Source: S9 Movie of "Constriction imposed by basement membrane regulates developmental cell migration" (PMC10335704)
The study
An egg chamber holds 15 nurse cells and an oocyte, enclosed by a monolayer of follicle cells and then a basement membrane. Border cells, a group of 6 to 10 anterior follicle cells, leave the epithelium at stage 9 and move between the nurse cells towards the oocyte. The authors alter basement membrane stiffness or cell tension and film this migration.

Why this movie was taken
It manipulates the nurse cells directly. Abi RNAi, reported earlier to lower cortical tension in follicle cells, is expressed in nurse cells with nosGal4. Top panel: control (nosGal4; HisYFP). Bottom panel: nos>abiRNAi; HisYFP. The grey signal is HisYFP, by its name a histone-YFP nuclear marker (not explained in the text). Live confocal imaging of dissected egg chambers; the paper's diagrams place anterior left. The printed clock runs 00:00 to 02:54, apparently h:min, about 3 min per frame. The bottom panel is blank in the last frame. Scale bars 20 µm.

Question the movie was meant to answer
Does expressing Abi RNAi in the nurse cells change how the border cells migrate, and if so, how?

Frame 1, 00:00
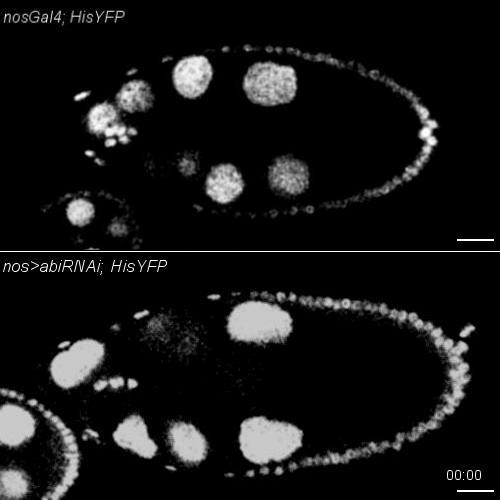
Each egg chamber pairs a germline core of nurse cells, which supply the oocyte, with a somatic follicle epithelium. Border cells normally delaminate from the anterior of that epithelium and crawl as a cohesive group between nurse cells, gripping them through E-cadherin and following growth-factor signals from the oocyte. They must pry nurse cells apart, so those cells are both their track and their obstacle. Abi belongs to the WAVE complex, which promotes Arp2/3-branched actin. Since nosGal4 acts in the germline, the knockdown should leave the border cells' own actin machinery intact and test their surroundings: softer nurse cells might yield more easily, or offer poorer traction.

Both chambers look like stage 9: follicle nuclei are crowded around the oocyte but sparse and flattened over the nurse cells, whose large nuclei are probably highly polyploid. The Abi RNAi chamber is longer, about 225 against 195 µm, so it may be slightly older or simply bigger. The control border cells form a compact knot of about six or seven nuclei beside an anterior nurse cell. In the RNAi chamber, three or four nuclei lie in a row along the migration path, slightly farther in, though other cluster members may be out of plane. Relative to the edge of the crowded follicle cells, both clusters have covered about a third of the way from the anterior tip. RNAi nurse nuclei are more lobed and elongated, possibly reflecting altered mechanics, although their signal is saturated. Speed must therefore be judged from each cluster's own starting point.

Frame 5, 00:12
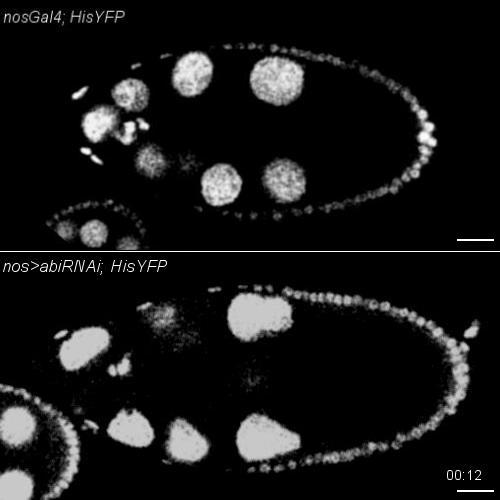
The control border cells are already advancing along the nurse-cell track, while the cluster in the Abi RNAi chamber mostly rearranges. In the control, one or two nuclei reach ahead by about 9 min and those behind then close up, carrying the group roughly 6 to 8 µm beyond the anterior nurse nucleus. This stretch-and-catch-up suggests that leading cells find grip between nurse cells and pull followers through cadherin junctions, although the forces are not visible here.

In the Abi RNAi chamber, the rear nucleus moves inward while the front one falls back, so the row shortens into a tight clump with little net progress. The cluster may be rounding up or tumbling against neighbouring nurse cells; nuclei leaving the focal plane could also shorten the row. Nurse nuclei there change outline, one becoming waisted, possibly because weakened cortical actin lets the cells deform, but a shifting optical section could contribute. Twelve minutes is too short to call a migration defect.

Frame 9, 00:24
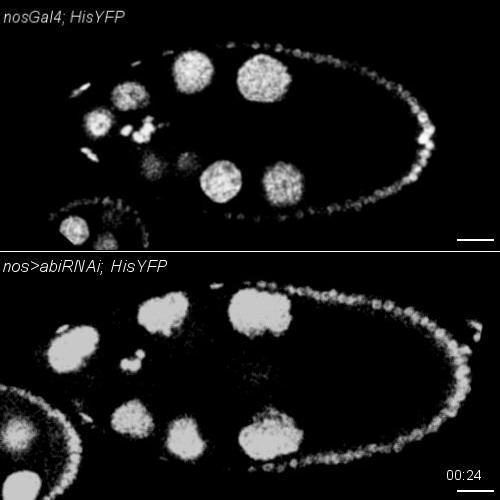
Both border cell clusters now move toward the oocyte, the Abi RNAi group included, after twelve minutes spent mostly rearranging. In that chamber a leading nucleus reaches ahead by 00:15 and those behind close up by 00:21, shifting the group about 6 µm. By 00:24 the front has stopped gaining and its leading nucleus has swung sideways, probably as the cells turn over within the cluster. The cluster evidently still finds grip between Abi-depleted nurse cells.

The control cluster stretches instead: its front gains a similar distance, with a faint nucleus farther ahead, while one trailing nucleus lags 2 to 3 µm from its old position. Rear cells may still be held by anterior neighbours.

Nurse nuclei near the RNAi cluster keep changing outline, one losing its taper, whereas control nuclei stay rounder even when displaced. Softer nurse cells could explain this, but some nuclei are also passing through the focal plane. Neither cluster is clearly faster yet.

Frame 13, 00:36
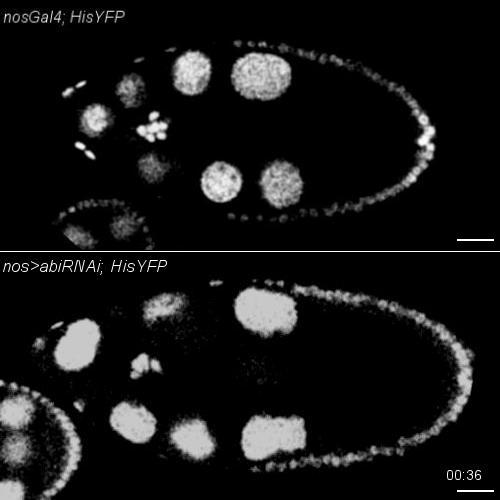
The Abi RNAi border cells now keep advancing while the control cluster moves and then pauses, so knockdown has not stalled migration. The RNAi front gains about 9 µm overall, led by one nucleus that pulls clear of the rest by 00:33, while the rear barely moves until 00:30 and then closes the gap by 00:36. Grip on Abi-depleted nurse cells evidently still supports this lead-and-follow cycle, although several nurse nuclei drift 1 to 3 µm the same way and may account for part of the gain.

The control's lagging rear catches up about 9 µm by 00:30, probably freed from anterior contacts. The cluster, about seven nuclei, then stays compact with no further gain, perhaps rounding up before nurse cells are prised apart ahead.

RNAi nurse nuclei keep reshaping, but a posterior control nucleus also broadens, weakening my link between nuclear shape and softness; out-of-plane motion could contribute in both.

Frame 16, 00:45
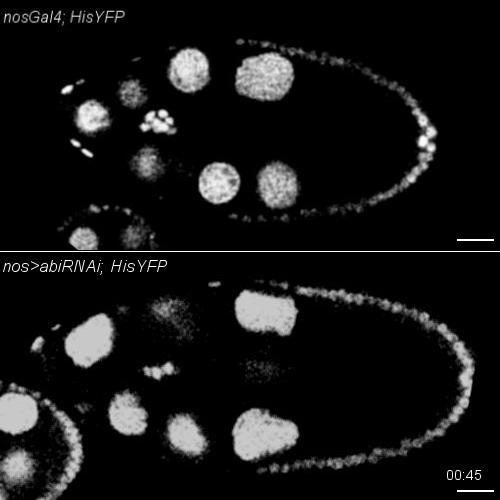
The Abi RNAi border cells now advance about twice as far as the control cluster, the first interval to hint that softer nurse cells let the group through more easily. In that chamber the rear moves up steadily, about 7 µm in all, while the front gains little until 00:42 and then surges as the clump draws out into a row. Two neighbouring nurse nuclei drift about 3 µm the opposite way, so tissue drift does not readily explain this gain. The anterior nurse nucleus shifts inward some 6 µm, perhaps as its cell relaxes into the space behind the cluster.

The control border cells resume after their pause, but the front gains only 4 to 5 µm and the rear about 2 µm, with a slight backward slip at 00:45 as the cluster spreads out. Tighter nurse cell junctions may resist them, although a single pair of chambers, possibly at different points along the path, cannot show that. One RNAi nurse nucleus fades by leaving the focal plane, so its changing outline says little about stiffness.

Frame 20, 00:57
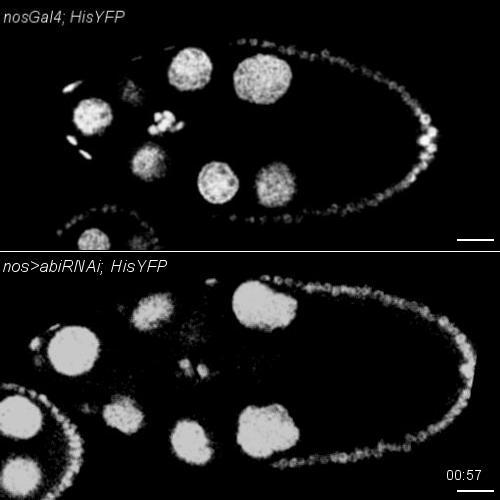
The Abi RNAi border cells now pull clearly ahead of the control cluster, as they would if depleted nurse cells let the group through more easily. Their visible front gains about 17 µm. A faint nucleus appears ahead by 00:51 and is probably the bright leader at 00:57, while those behind follow. The apparent rear gain is inflated because one trailing nucleus drops out of view by 00:48. With only two or three nuclei in plane, rotation of the cluster could also exaggerate the speed, although neighbouring nurse nuclei show no comparable forward drift. The edge of the crowded follicle cells also retreats about 6 µm toward the posterior in this chamber but hardly moves in the control, so the RNAi chamber may be passing through stage 9 faster as a whole.

The control cluster gains only about 4 µm. It first bunches up, rear closing on front, and after 00:51 extends forward again, so it still grips; greater resistance is one possible reason for its slowness.

The anterior RNAi nurse nucleus rounds up and moves back about 8 µm, so its earlier inward shift was not lasting relaxation behind the cluster; it may reflect reversible nurse cell movement or a changing optical section.

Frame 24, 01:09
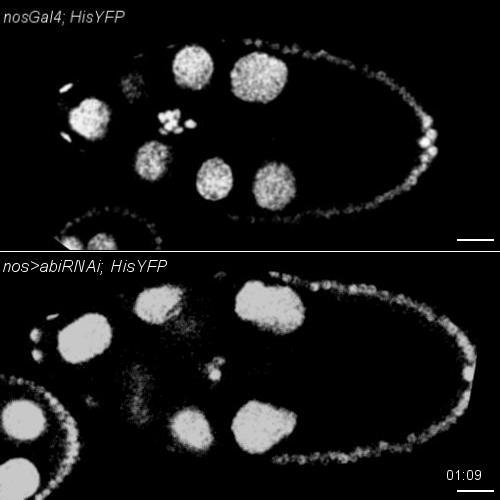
The lead-and-follow cycle is now clear in the control border cells, narrowing the gap in speed with the RNAi chamber. Their leading nucleus reaches ahead between 01:00 and 01:06, and the rear starts catching up from about 01:03. Front and rear each gain 5 to 7 µm, so the control track is passable, even if resistance is higher.

The Abi RNAi cluster's front gains about 8 to 9 µm, half its previous advance. Its rear closes faster, and the nuclei swing from a row along the path to a stack across it. The cells are probably tumbling after their surge, perhaps where several nurse cells meet, though with only two or three nuclei in plane some apparent shortening could be focal.

The anterior RNAi nurse nucleus elongates and returns about 6 µm inward, while two neighbours fade, one reappearing. This back-and-forth supports reversible nurse cell movement. Control nuclei shift less, consistent with stiffer cells, but whether such motion opens the path is unknown.

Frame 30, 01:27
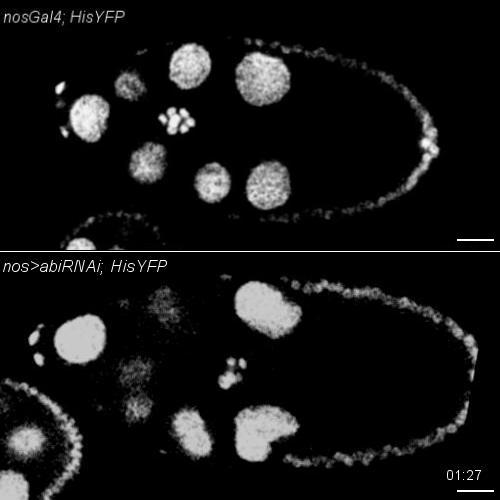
The control border cells stall and regroup over this interval, while the Abi RNAi cluster keeps advancing, widening the gap again after the previous slowdown. In the control, the leading nucleus draws back about 5 µm by 01:12. The group then recovers that ground slowly and ends as a rosette of about eight nuclei with no net gain in front position. The leader probably lost its hold and was pulled back by cohesive followers, although slight backward drift of nearby nurse nuclei could hide a small advance.

The RNAi front gains about 12 µm and the rear about 7 µm, mostly by 01:21, with a brief slip at 01:24. The cluster now enters the space between the last pair of nurse nuclei before the oocyte.

The pair's lower nucleus develops a deep notch from 01:18 and stays bright, so complete defocus cannot explain it. The notch faces away from the border cells, arguing against direct pushing by the cluster; intrinsic deformability of the depleted nurse cells remains a guess.

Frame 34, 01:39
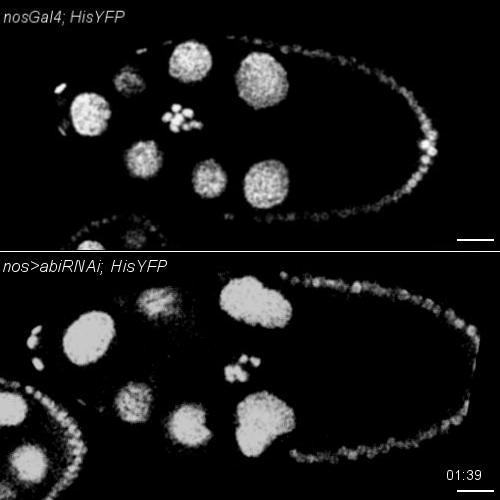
The Abi RNAi border cells push on between the last pair of nurse nuclei before the oocyte, while the control cluster stretches briefly and then holds. The RNAi front gains about 7 µm, most of it after 01:30. The rear lags until 01:36, then closes up for a net 3 µm. The upper nurse nucleus of the pair moves some 6 µm toward the anterior, opposite to the cluster, so tissue drift does not carry the border cells forward. Displaced nurse cytoplasm could be flowing back past them, but no membranes are visible to test this.

The control cluster sends a nucleus about 4 µm ahead by 01:30 and keeps that gain, but its rear barely follows. Its leader now seems to hold its grip, unlike in the earlier pull-back.

The deep notch in the lower RNAi nurse nucleus opens out, while a more anterior one gains a small indentation. Such changes look reversible and are not tied to the cluster's passage; focal shifts may contribute.

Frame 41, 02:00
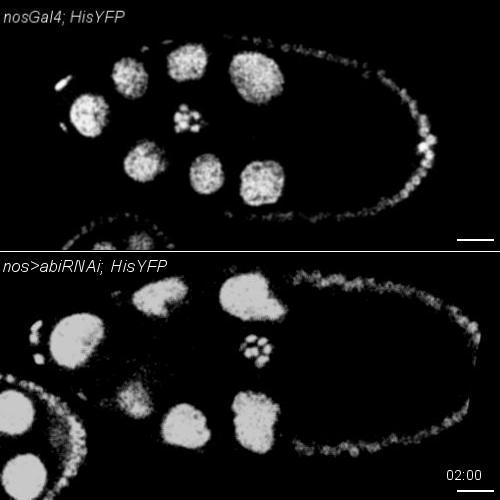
The Abi RNAi border cells complete another lead-and-follow step toward the oocyte, while the control cluster mainly gathers in its rear. In the RNAi chamber the rear closes about 5 µm by 01:48 while the front holds; the front then gains some 6 to 7 µm, mostly by 01:57. The group also swings toward the midline and ends as a rosette of about six nuclei near the posterior edges of the last nurse nuclei. With this many nuclei in plane, its lead over the control is less likely to be an artefact of a few stray cells.

The control front hardly moves: a dim leading nucleus gets about 2 µm ahead around 01:54 and then slips back, although the rear gains some 6 µm. Slight anterior drift of nurse nuclei may hide part of its advance. The cells remain motile and cohesive, so the weak step is probably holding new ground ahead.

RNAi nurse nuclei still notch and refill, including one well behind the cluster, so border cell pushing is unlikely to be the general cause.

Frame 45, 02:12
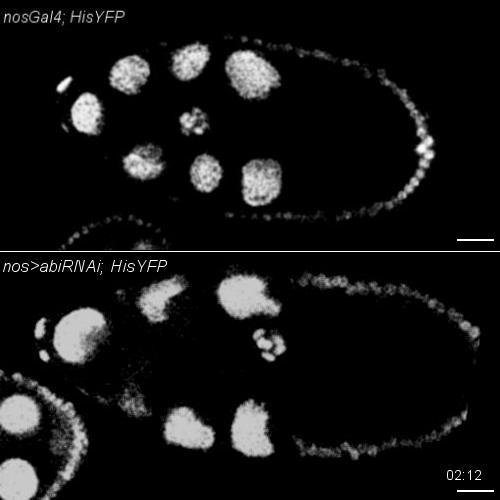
The Abi RNAi border cells keep crawling, and their leading cells now draw just past the last pair of nurse nuclei, so they are probably near the oocyte border, though no membrane marks it. The front gains about 7 µm, mostly after 02:03, and ends some 2 to 5 µm beyond the posterior edges of those nuclei. The rear gains about 6 µm, mainly toward the end, but still lies between them. All the while the cluster stays a rosette with little stretch, which suggests that its members pull together. It also drifts about 3 µm toward the upper nurse nucleus, perhaps where the gap is easiest to enter.

The control cluster advances only about 3 µm as a compact group, front and rear together, with no clear reach-and-catch-up. It is neither stuck nor slipping; firmer nurse cells could explain the slow pace, but its chamber also looks younger, since its crowded follicle cells still overlie the last nurse nuclei whereas the RNAi follicle edge already lies posterior to them.

The last lower RNAi nurse nucleus becomes concave on its oocyte side, again away from the border cells. A control nucleus also turns patchy, probably as it crosses the focal plane, so altered nuclear appearance alone is not specific to Abi loss.

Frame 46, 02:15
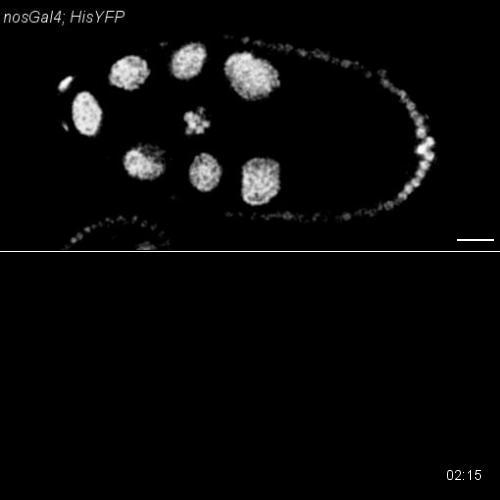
The control border cells keep creeping toward the oocyte as a compact rosette. The rear closes by about 2 µm and the front gains about 1 µm, so this is mostly cells reshuffling within the cluster, too little in one frame to call a new step. The nurse nucleus above them drifts about 1 µm toward the anterior, so tissue drift is not carrying the cluster forward. It remains between the middle nurse nuclei, short of the last pair.

The Abi RNAi recording ends here. The blank panel is not a biological event, and arrival at the oocyte was never shown directly: the cluster was last seen with its front just beyond the last nurse nuclei and its rear still between them. Its front travelled roughly twice as far as the control's in the shared 02:12. That fits Abi-depleted nurse cells being easier to part while still giving traction, but nurse cell tension was not measured here, this is one chamber each, and the RNAi chamber is larger and its follicle edge retreated farther, so faster overall development could also contribute.

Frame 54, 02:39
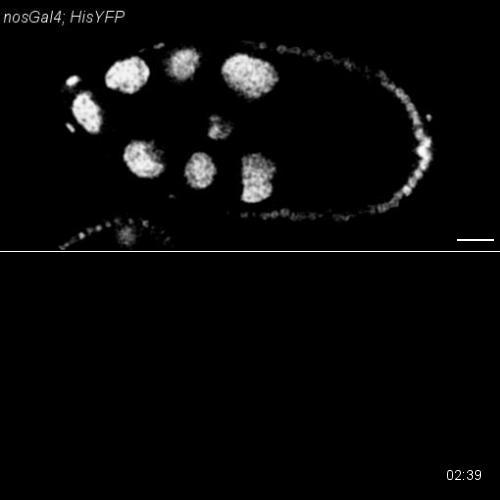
The control border cells make one of their strongest runs, gaining about 12 µm in 24 min. They pass the middle nurse nuclei and approach the last pair. Leading cells reach ahead first, giving the front about 8 µm by 02:30, and the rear then closes quickly for a similar net gain. The group veers slightly toward the lower nurse cells while nearby nurse nuclei drift up to 3 µm toward the anterior, so bulk tissue drift does not carry it. Fewer, dimmer nuclei remain as the cluster partly leaves the focal plane, which could exaggerate the late rear gain.

At about 0.5 µm/min, this rivals the RNAi cluster's usual pace. Untreated nurse cells can therefore yield readily, and the control's earlier slowness may partly reflect local path geometry or intermittent grip.

The last lower control nurse nucleus narrows and develops a notch on its oocyte side, so my earlier use of notching as a hint of Abi-dependent softness no longer holds.

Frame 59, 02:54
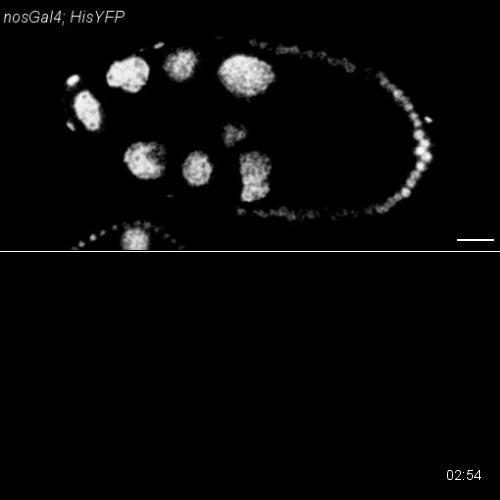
The control border cells keep their faster late pace and enter the space between the last pair of nurse nuclei, but they have not reached the oocyte when the movie ends. Front and rear each gain about 8 µm in 15 min. The front reaches ahead by 02:45 and then mostly holds until a last small gain at 02:54, while most of the rear's gain comes after 02:48, another lead-and-follow step. The nearby nurse nuclei drift 1 to 2 µm toward the anterior, so the tissue is not carrying the cluster. Only a few dim nuclei are in plane, making its exact edges uncertain.

The front of the Abi RNAi cluster had already passed its last nurse pair by 02:12, so in this pair knockdown is associated with faster migration. Lower nurse cell tension may make those cells easier to part. However, tension was not measured, the control's late speed shows that normal nurse cells also yield, and the control cluster now sits almost level with the edge of its own crowded follicle cells, so relative to its chamber's progress it is not badly delayed. The persistently waisted last lower control nucleus again shows that nuclear shape is a poor guide to softness.

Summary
Border cells crawl as a cohesive group between nurse cells, which serve as both track and obstacle. HisYFP follows the nuclei, while nosGal4 targets Abi RNAi to the germline, so the experiment tests the border cells' surroundings. At 00:00 both clusters lie near the anterior; the RNAi chamber is somewhat longer, about 225 against 195 µm. Leading cells repeatedly reach ahead and followers close up, with pauses, slips and reshuffling, in both chambers. By 00:36 the visible fronts have gained similar distances, about 17 µm in control and 13 µm in RNAi. The chambers then diverge. By 01:27 the RNAi cluster enters the gap between the last nurse nuclei, about 60 µm from its start, while the control has gained about 31 µm. At 02:12, when its recording ends, the RNAi cluster's front is just past those nuclei and its rear still between them. The control speeds up after 02:15 and is still between its last nurse nuclei at 02:54. Nurse nuclei often drift toward the anterior, so bulk drift does not carry the clusters forward.

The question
In this pair, Abi knockdown in nurse cells is associated with faster border cell migration. Between 00:00 and 02:12 the RNAi front travels about 80 µm (0.6 µm/min) and the control about 40 µm (0.3 µm/min). The difference opens between 00:36 and 01:27 and widens further by 02:12. At 02:54 the control still lags behind where RNAi stood at 02:12. The RNAi cluster stays cohesive and keeps its traction. Lower nurse cell tension making the cells easier to part is a plausible explanation, untested here; in other work, stiffer nurse cells accompany delayed migration (PMC8547955).

The movie answers only partly. There is one chamber each, with few nuclei sometimes in plane. Control clusters in two of the study's other movies (other Gal4 drivers) move at about 0.4 and 0.6 µm/min, so this control is slow and the RNAi speed lies within the control range. Measured instead against the retreating edge of the crowded follicle cells, a standard gauge of on-time migration (PMC8547955), both clusters start about a third of the way and at 02:12 stand at roughly 0.8 in control and 0.9 in RNAi. Much of the speed difference may therefore be shared with the chamber's overall progress.

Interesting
1. The speed difference appears only after about 00:36, and the control moves at about 0.5 µm/min after 02:12. Resistance may therefore vary along the path, perhaps with nurse cell junction geometry. Confidence is moderate to low. Plotting speed against position in many chambers with labelled membranes would test it.

2. The edge of the crowded follicle nuclei retreats about 25 µm toward the posterior over the RNAi germline, from beside the last nurse nuclei to beyond them by 02:12, but less than 10 µm in the control. Softer nurse cells might ease follicle cell spreading, or this larger chamber may be older or developing faster. Confidence is moderate that the edges move differently, low about the cause. Measuring both movements in staged chambers, with follicle membranes marked, would separate these.

3. RNAi nurse nuclei are elongated and lobed from the start, more so than early control nuclei, and reversibly notch, often away from the border cells. Abi loss may alter perinuclear actin or cytoplasmic flow. Confidence is low: the signal is saturated, and control nuclei become as elongated, and also notch, late. Unsaturated three-dimensional imaging with lamin and actin markers, plus laser ablation to measure tension, would test it.

